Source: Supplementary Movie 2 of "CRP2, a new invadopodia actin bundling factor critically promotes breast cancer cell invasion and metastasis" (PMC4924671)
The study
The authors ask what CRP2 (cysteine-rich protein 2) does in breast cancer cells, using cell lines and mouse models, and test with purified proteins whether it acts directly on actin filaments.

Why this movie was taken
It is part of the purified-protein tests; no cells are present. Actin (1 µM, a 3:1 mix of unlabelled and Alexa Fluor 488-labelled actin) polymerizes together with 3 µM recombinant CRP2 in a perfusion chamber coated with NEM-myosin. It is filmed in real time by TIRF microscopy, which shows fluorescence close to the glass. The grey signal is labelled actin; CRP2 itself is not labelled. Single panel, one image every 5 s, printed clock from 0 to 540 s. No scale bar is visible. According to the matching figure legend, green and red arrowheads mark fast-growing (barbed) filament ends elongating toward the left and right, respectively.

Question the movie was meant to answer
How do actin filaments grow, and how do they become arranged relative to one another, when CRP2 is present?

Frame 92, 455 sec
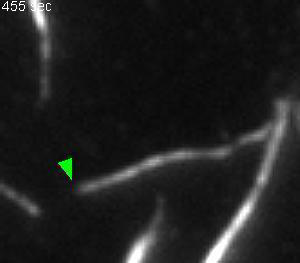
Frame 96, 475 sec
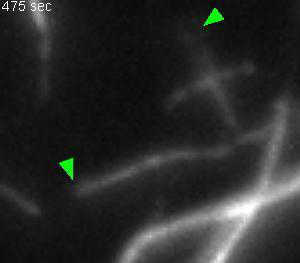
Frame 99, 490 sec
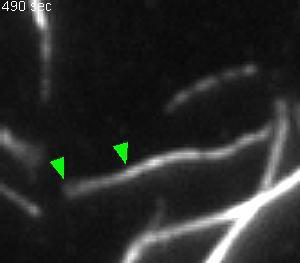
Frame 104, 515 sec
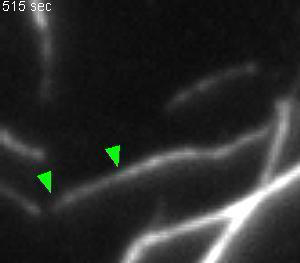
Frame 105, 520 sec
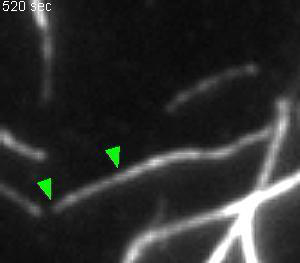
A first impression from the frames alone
A filament captured beside the weak point partly refills it, like a splice. Seen: a filament with its non-barbed end beside the notch swings at 470-485 s and lies along the bundle by 490 s. The bundle brightens up to that filament's barbed end, and the notch becomes markedly less deep and stays so. Inference: a crosslinker that catches loose filaments could mend a damaged bundle without new polymerization at the break. Whether the filament truly spans the notch is unresolved, and whether capture there is more than coincidence is unknown. The attachment point may be a broken or frayed filament end.

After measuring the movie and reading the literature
A loose actin filament bridges a bundle's gap
In one event in a test with purified proteins, a loose actin filament swung onto an actin bundle and lay across a thin, dark spot in it, so the spot filled in at once with ready-made filament; this looks like ordinary bundling that happened to cover a weak spot, and nothing shows that the bundle regained strength.

Purified actin grows with CRP2 on a glass surface. A bundle develops a dark notch at a kink, and late in the movie a loose filament swings beside it and joins. The question was whether this filament really lies across the notch, and whether that counts as mending.

What cannot be shown comes first. There is one event. The movie has no cutting, no force measurement, no labelled CRP2 and no capture without CRP2. Preference for damage, load bearing and the role of CRP2 itself are untested.

The geometry is clear. The notch fell from nearly as bright as its flanks to about a third, then rose to about three quarters between 480 and 490 s and stayed there for the remaining 50 s. It gained roughly one filament's worth of light. Bundle width was similar before and after, and a separate free filament became dimmer. Subtracting before from after leaves one continuous strip that ends about 0.5 um beyond the notch. With the end position forced, 6 of 6 before/after pairs preferred an end beyond the notch, and 0 of 5 comparisons without capture gave a positive step. The strip's length agrees with the swinging filament.

Some measurements are weaker. The link between filament and bundle is dim before landing. Late fits are less sharp, and the fitted left end lies a few pixels to the right of the arrow tip.

The source paper shows this capture in Figure 3E as crosslinking and says bundles grow by fusion of existing filaments. Its coloured line stops short of the notch, which the subtraction does not support. Other panels of Figure 3 and the supplement add nothing on gaps.

'Mending' goes further than the data. In a random-placement simulation, such a filament covers the notch in about half of trials and ends just beyond it in about a quarter. The notch may be a break, a poorly labelled stretch, bleaching or a lifted segment. A dip at this kink existed in the original filament, was covered by an earlier captured filament, and later deepened again, so cover need not last. In Movie 3 a similar notch, where nothing lands, does not refill; that is a single comparison.

The nearest paper opened, on zyxin, rebuilds bundle repair with motors, VASP and alpha-actinin, and cites the earlier idea of crosslinking existing fragments into gaps. Zippering by fascin is established. What is left is one measured example of an existing filament bridging a dark spot in a CRP2 bundle: real, but most simply ordinary capture.

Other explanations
1. Refocusing or brightness change as the sole cause: ~2%; similar width, gain confined to x~130-252, control filament dims.
2. Captured filament stops short of the notch (Fig 3E magenta line, ending ~x 226) and blur refills it: ~5%; worse fit in 6 of 6 pairs, gain at x 239-250 as large as at 205-224.
3. New polymerization in the gap: ~3%; ~120 px of gain coincides with landing.
4. A lifted segment pushed back toward the glass: ~7% as a contributor; does not explain the even gain along the whole filament.
5. Capture attracted to a broken or frayed end: ~12%; untested, and chance suffices.
6. Nature of the notch (break, low-label stretch, bleaching, lift): unresolved. A dip was already there in the original single filament (250-360 against 360-530 to its left), was refilled to ~830-860 at the first capture, then deepened.

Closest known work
Nearest opened: PMC11118565 (zyxin, passages): reconstituted repair of ruptured or laser-cut actin bundles by another LIM protein; it cites an older idea that alpha-actinin could crosslink pre-existing fragments to fill stress fibre gaps, then favours new filaments nucleated by VASP. Same: LIM protein, bundle gap, actin recovers. Different: motors, tension, VASP, alpha-actinin.
Left as new: one direct example of a single existing filament laid across a dark spot in a CRP2 bundle, without motors or nucleators, with its overlap on both sides measured.
PMC4924671 (source, opened): same event shown as crosslinking; the notch and its bridging not described.
PMC9479110 (fascin, passages): filaments zip together in TIRF; some connections break near the first crosslink; no gap bridging in the passages read.
Abstracts only: PMC1318456 (CRP1 bundles actin), PMC3749209 and PMC3711034 (LIM proteins at stress fibre damage), PMC10259482 (stereocilia gaps refilled by new actin).

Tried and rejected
Focus or exposure change (width, blurred frames and free filament argue against). Duplicate frames (none). Filament ending at or before the notch, as the figure overlay suggests (rejected by free and forced edge fits and the difference image). Capture preferring the notch: simulation shows chance is enough. Repeat in Movie 3: none, no filament lands on its notch. True break against low label: not settled, the gap is near the resolution limit. Eight literature searches found no crosslinker-only gap bridging; a limited search.

